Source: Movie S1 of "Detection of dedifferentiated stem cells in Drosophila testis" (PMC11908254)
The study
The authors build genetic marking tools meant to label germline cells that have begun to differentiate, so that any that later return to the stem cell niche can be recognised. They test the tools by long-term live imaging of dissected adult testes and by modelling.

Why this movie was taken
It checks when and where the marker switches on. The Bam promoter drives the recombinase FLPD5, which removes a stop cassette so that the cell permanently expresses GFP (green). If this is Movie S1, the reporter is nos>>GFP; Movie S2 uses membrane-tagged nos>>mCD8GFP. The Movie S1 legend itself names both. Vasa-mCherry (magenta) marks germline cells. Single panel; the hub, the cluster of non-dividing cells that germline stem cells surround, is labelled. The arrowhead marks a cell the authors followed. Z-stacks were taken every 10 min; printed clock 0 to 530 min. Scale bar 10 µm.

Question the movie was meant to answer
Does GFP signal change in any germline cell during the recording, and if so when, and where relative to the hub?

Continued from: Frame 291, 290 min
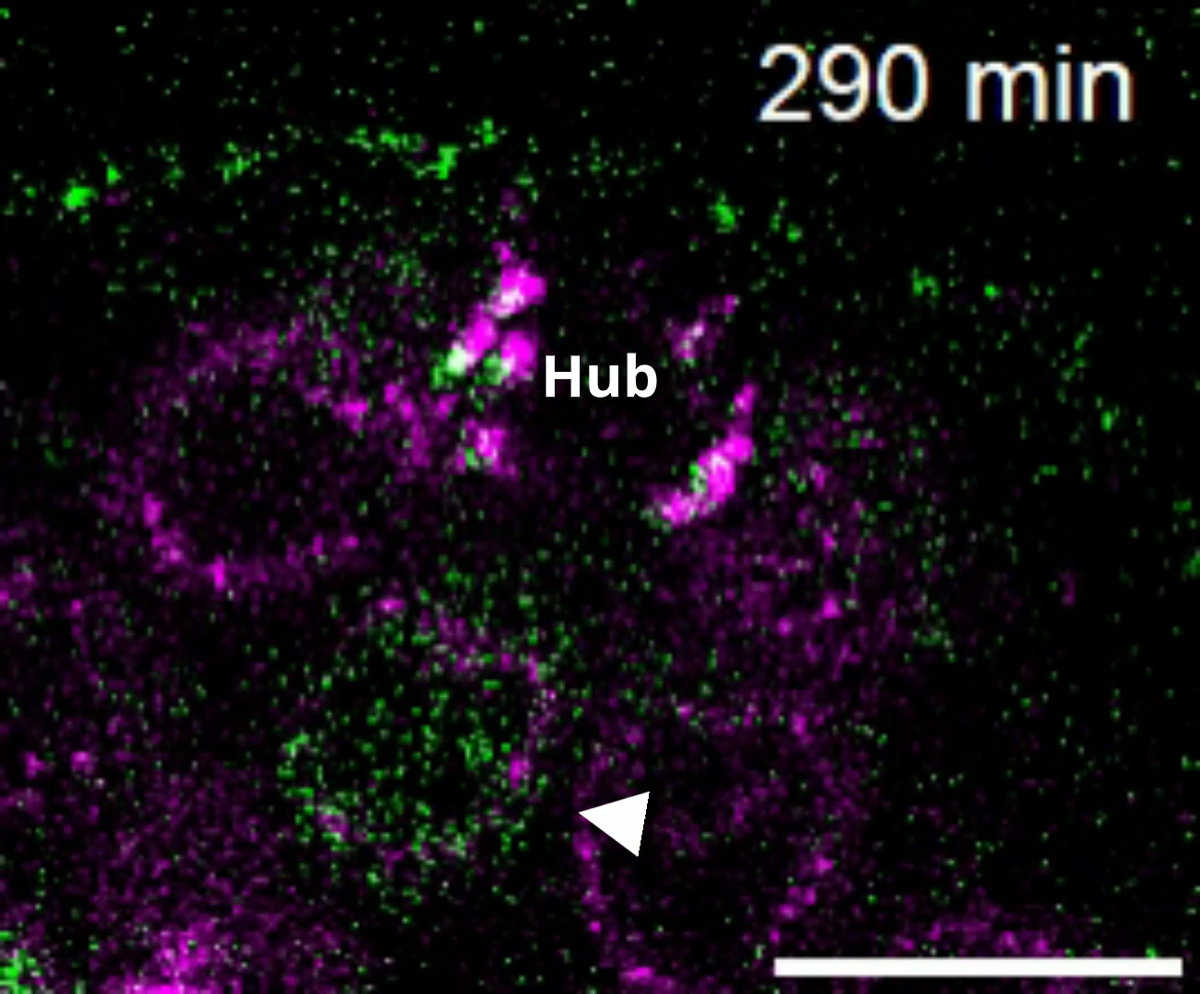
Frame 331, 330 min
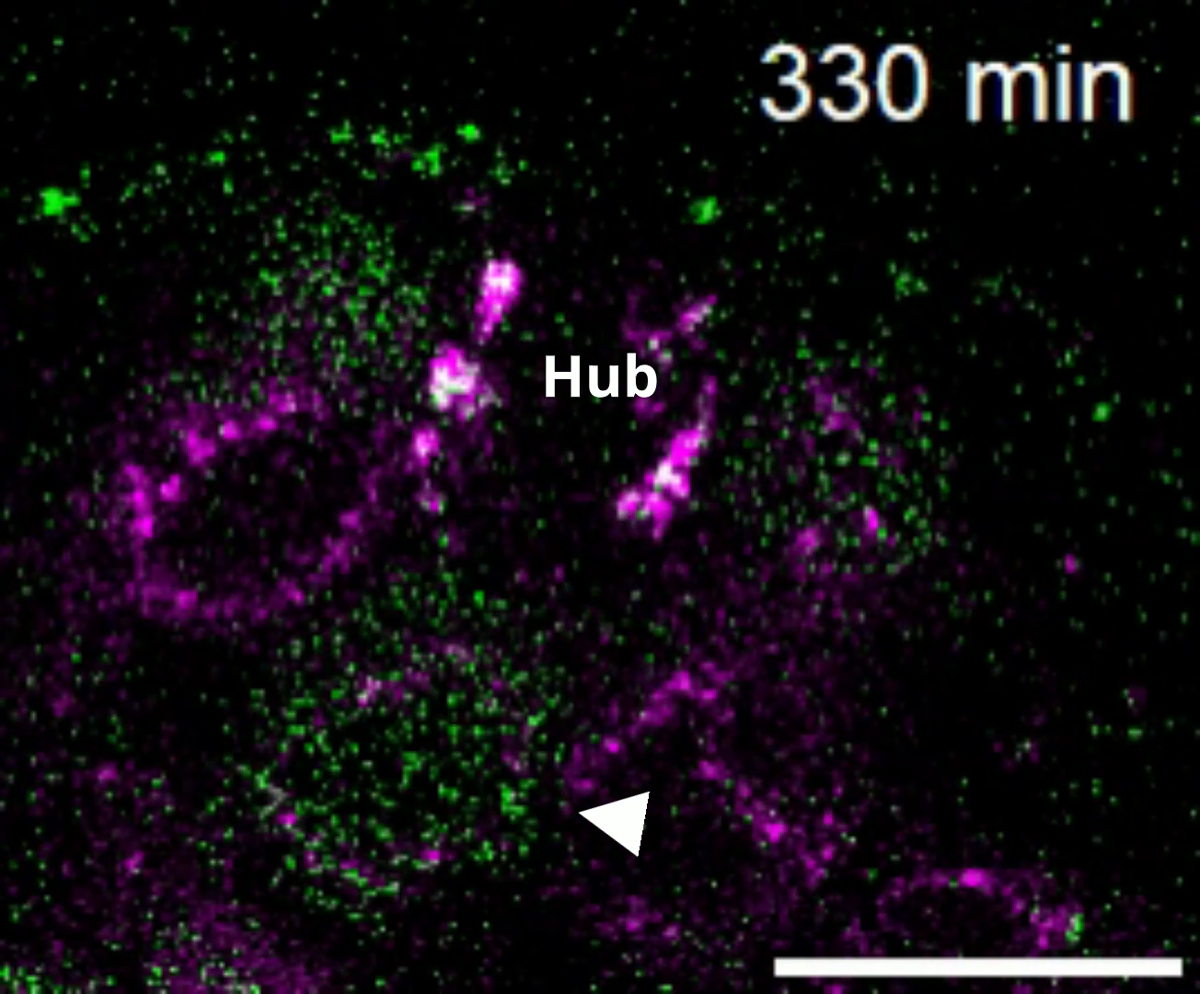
The arrowhead cell keeps its GFP while still lying beside the hub, as expected once FLPD5 has permanently removed the stop cassette. Its signal fluctuates but persists at every time point. By 330 min it fills an area about 7–8 µm across, both inside the broken Vasa rim and between that rim and the hub, fitting freely diffusing GFP in nucleus and cytoplasm. Any further gain since 290 min is too small to separate from noise. The nucleus stays single and about 3–4 µm from the hub's inner edge, so the cell has neither visibly divided nor left.

A second diffuse GFP area, about 3–4 µm wide, becomes clear at the hub's flank by 320 min and persists at 330 min, just above a germ cell whose Vasa-ringed nucleus stays dark. It lies where the tip patch sat until 210 min and lacks its own ring, so the same labelled structure re-entering the plane is more likely than a new switch-on. Across the hub, a germ cell with patchy Vasa also shows weak GFP; from its place it is probably the cell already labelled at the start. A dark Vasa-ringed nucleus lies next to the arrowhead cell and does not share its GFP.

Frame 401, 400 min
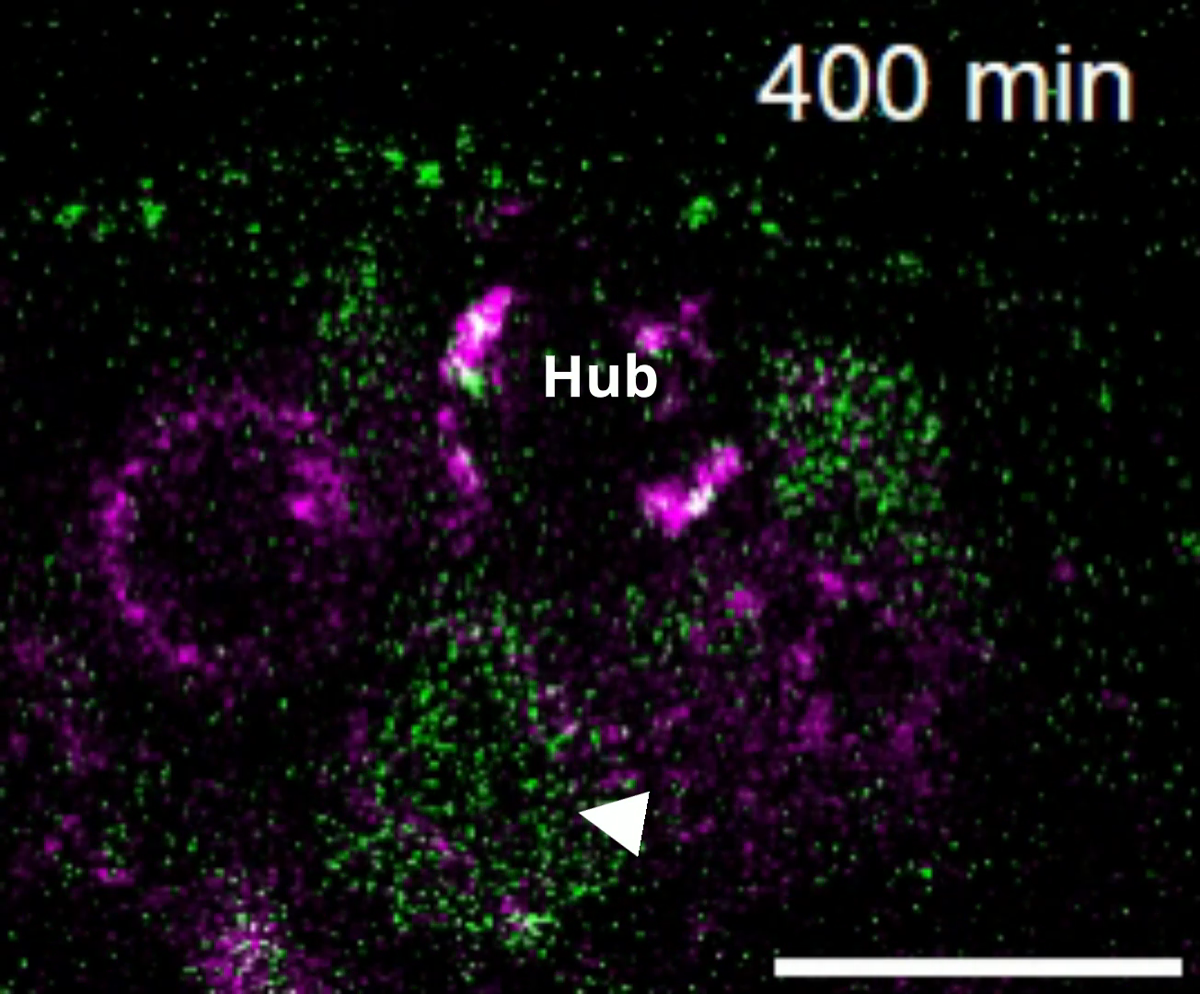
The arrowhead cell stays GFP-positive from 330 to 400 min, as expected of a cell whose stop cassette is permanently excised. Its nuclear signal edges up by roughly a fifth to a quarter by 370–390 min, suggesting that accumulation is approaching a plateau, and remains far weaker than the brightest GFP seen near the tip. The GFP area, about 7–8 µm across inside a patchy Vasa rim, stretches to about 8.5 µm by 400 min, still reaching toward the hub. The rim is hard to follow at 380–390 min, but arcs of it still surround the GFP at 400 min, and no daughters separate. The flanking cell's Vasa-ringed nucleus stays dark.

The hub-flank patch flares at 340 min and collapses by 350 min. That is too fast for turnover of stable GFP, which supports movement through the plane.

Across the hub, the weakly labelled area grows denser by 400 min, to about 4–5.5 µm wide, as its Vasa thins. This could be GFP accumulating in a germ cell marked earlier or a fuller slice of it; persistence alone would not separate these.

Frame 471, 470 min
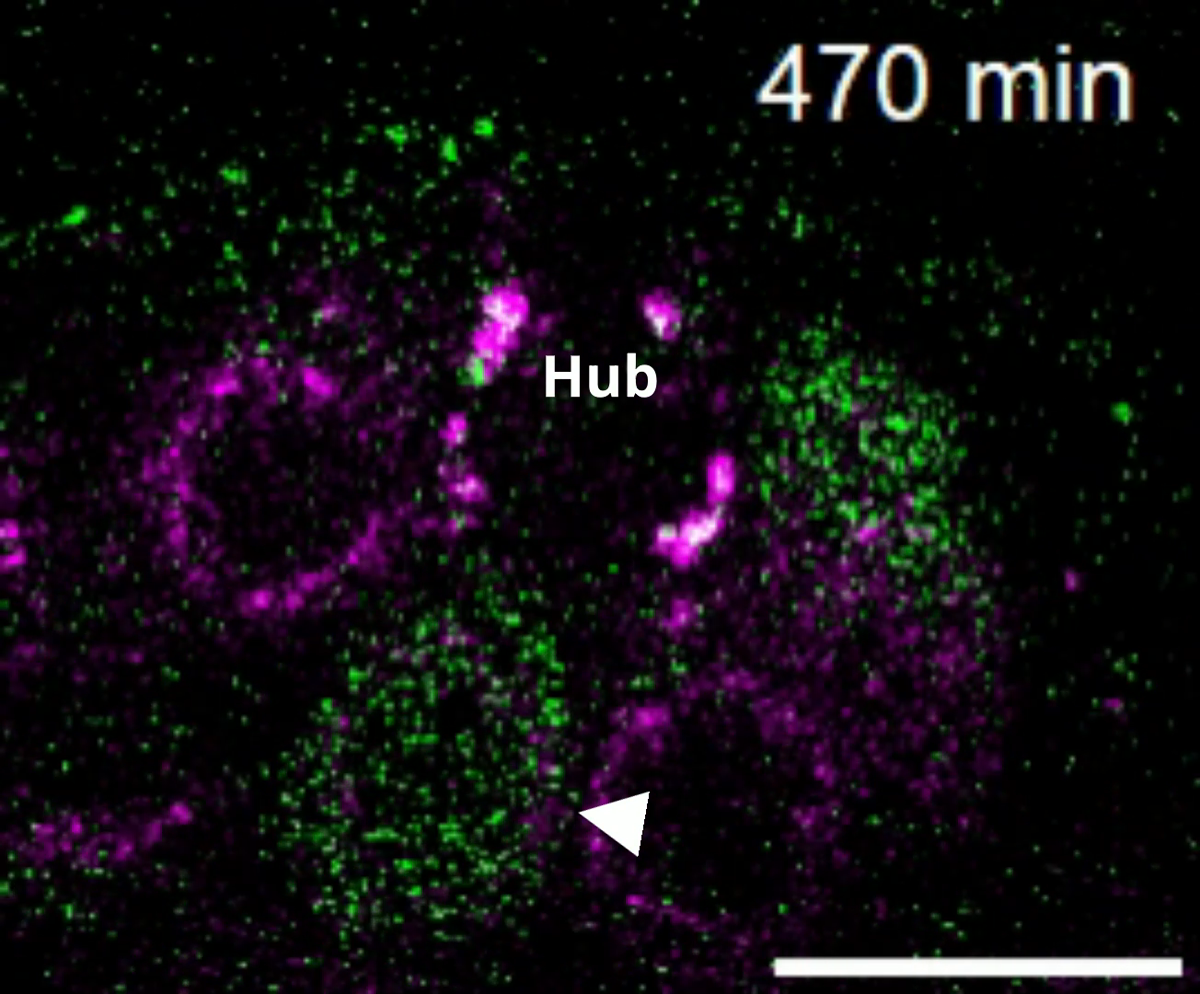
A germ cell bordering the hub, across from the arrowhead cell's side, now carries dense GFP. Its signal roughly doubles between 330 and 400 min, peaks near 420 min and then stays level, over an area about 4 by 6 µm, to 470 min. The rise over about 90 min could be accumulating stable GFP. Because the germ cell at this place already carried weak GFP at the start, and the bright area lacks a complete Vasa ring, a shift toward a fuller slice of an already marked cell is at least as likely as a new switch-on.

The arrowhead cell keeps diffuse GFP in an area about 8 µm across, ending within roughly 2 µm of the hub's inner edge, without further gain: its accumulation has levelled off. Patchy perinuclear Vasa again frames a single GFP-filled nucleus at 440–470 min, so it has neither visibly divided nor left the niche. A Vasa-ringed nucleus beside it is clear by 470 min but dark, and a similar dark nucleus lay there at 290–330 min. A recent daughter would inherit GFP, so this is probably another germ cell moving in and out of the plane. The flanking germ cell also stays unlabelled, so marking remains cell-specific.

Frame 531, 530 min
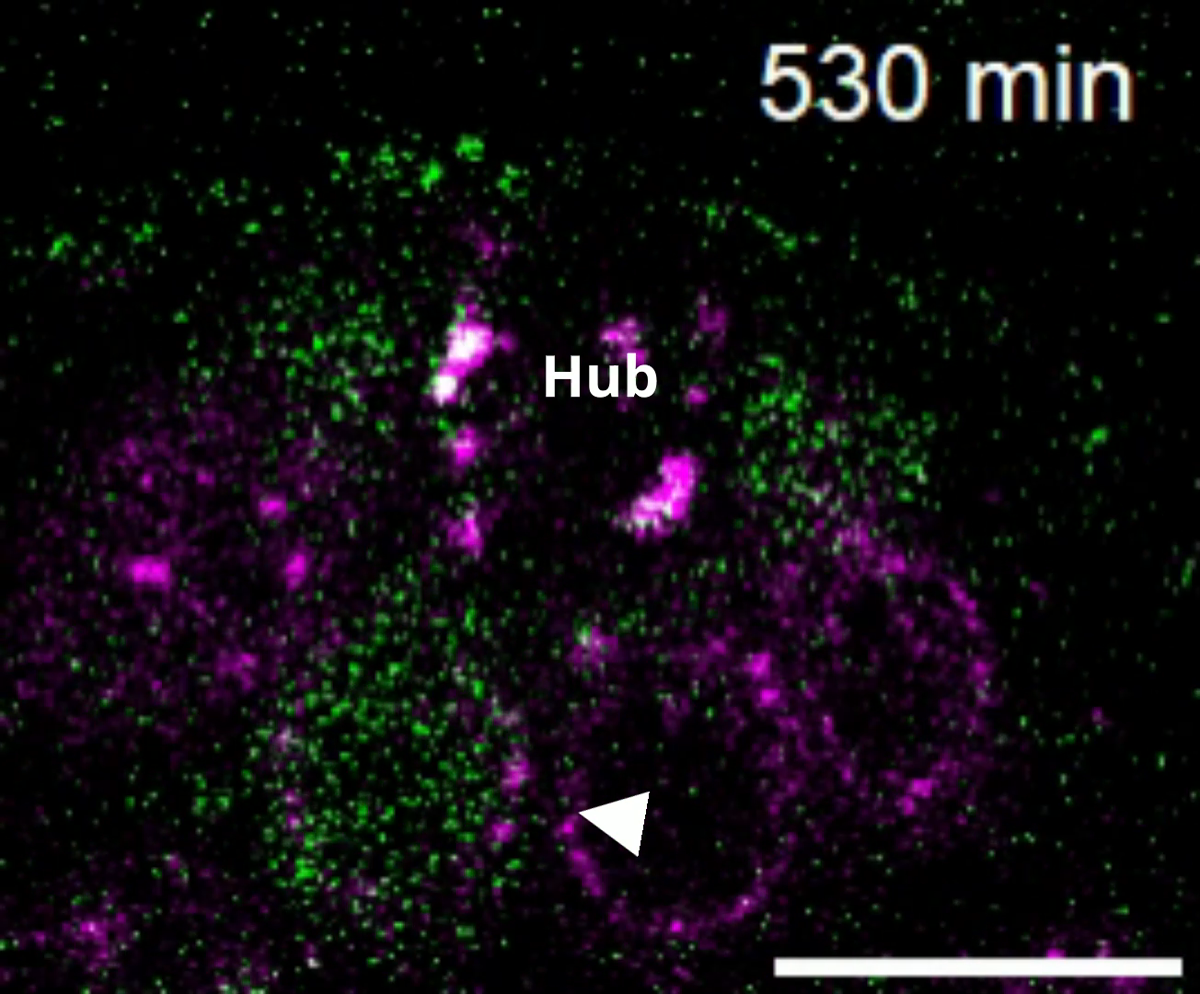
The arrowhead cell ends the recording still marked and still beside the hub, about five and a half hours after its GFP first rose. Its GFP stays level, and perinuclear Vasa at 510–530 min forms a thin rim, about 6–7 µm across, around one GFP-filled nucleus, good evidence for a single undivided germ cell. Neighbouring Vasa-ringed nuclei stay dark. No return from a distant cyst is seen, so the cassette can be excised in a cell at or very near the niche; GFP here need not mean dedifferentiation. Brief Bam-promoter activity in a niche cell, or leaky FLPD5, could each do this, and nothing in the movie reports which. The authors call the cell in Movie S1 a GSC, which fits its place, though this plane alone cannot exclude a gonialblast.

The labelled area across the hub persists but dims at 500 min, recovers fully by 510 min, and weakens again by 530 min. Stable GFP would not halve and recover within 20 min, so changing slices account for much of its brightness. It lacks a Vasa ring, while the germ cell below it gains one and stays dark.

At 530 min the flanking cell's ring gives way to diffuse Vasa with puncta as GFP haze appears above it, probably a new slice.

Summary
At the testis tip, hub and somatic signals maintain germline stem cells (GSCs), in which, from other work, *bam* is repressed [PMC12458193]. The marker is meant to record *bam* promoter activity permanently: FLPD5 excises the stop cassette, then the nos reporter makes GFP, which becomes visible only after a delay.

From 0 to about 190 min, the arrowhead cell lies beside the hub with a Vasa-rimmed nucleus at background GFP. GFP is two to three times its early level by 200–210 min, climbs to about eight times by 280–290 min, edges up to about ten times by 370 min and then stays level to 530 min, filling an area about 8 µm across. This fits new, freely diffusing GFP accumulating after an unseen earlier recombination. The cell does not visibly divide or leave the hub region.

The flanking germ nuclei stay dark, but one germ cell across the hub carries weak GFP from the first frame. A cell away from the hub is strongly labelled from 60 min, and a tip patch comes and goes, at 10 min, from 100 to 210 min and again around 320–340 min; these fast changes probably reflect labelled structures crossing the plane.

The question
Yes: the arrowhead germ cell gains GFP during the recording, becoming detectable at about 200 min and clear by 240–290 min. Its Vasa-rimmed nucleus is dark at 0 and 160 min, but GFP-filled at 290 and 530 min, while the flanking nucleus stays at background. It lies next to the hub, its nucleus roughly 3–4 µm from the hub's inner edge, with no visible return from a distant cyst.

GFP fills the nucleus, unlike the membrane-tagged reporter in the companion movie, where a gonialblast about 20 µm from the hub lights up around a dark nucleus. This is therefore almost certainly Movie S1, whose legend describes spontaneous GFP activation in a GSC. The location fits that label, but one noisy plane without a hub-membrane marker cannot by itself exclude a displaced gonialblast, and GFP onset does not date recombination. Nor does the movie report *bam*, so true promoter activity and leaky FLPD5 remain open. With a different driver, *bam-Gal4*, lineage marking labelled no GSCs in newly eclosed flies [PMC6070334], so a marker that can switch on at the niche would overcount dedifferentiation.

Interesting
1. A Vasa-ringed germ cell across the hub already has GFP in its nucleus at 0 min, several times above its neighbours, and the bright area there from about 400 min may be the same cell. It was probably marked before recording. Confidence: moderate for early marking, low for identity over time. Compare matched testes lacking FLPD5 and track full z-stacks.

2. The arrowhead nucleus lies about 6.5–7 µm from the hub's centre up to 120 min, but roughly 8.5–9 µm from 200 min onward, so the shift roughly coincides with GFP onset. Its GFP-filled cytoplasm still reaches the lower Vasa clumps at the hub. This could mean loosening contact as the cell begins differentiating, or merely tilt. Confidence: low. Image hub and germ-cell membranes in 3D, with a live Bam reporter.

3. Dense Vasa clumps border the hub throughout, with variable GFP-channel overlap. The companion testis shows the same clumps with similar overlap although its marked cell is far from the hub, so this overlap is probably not the lineage reporter. They could be germ granules concentrated at GSC–hub contacts, or autofluorescent material. Confidence: moderate that they recur, low about their identity. Stain for Vasa, other nuage proteins and Fas3, with single-fluorophore and unlabelled controls.

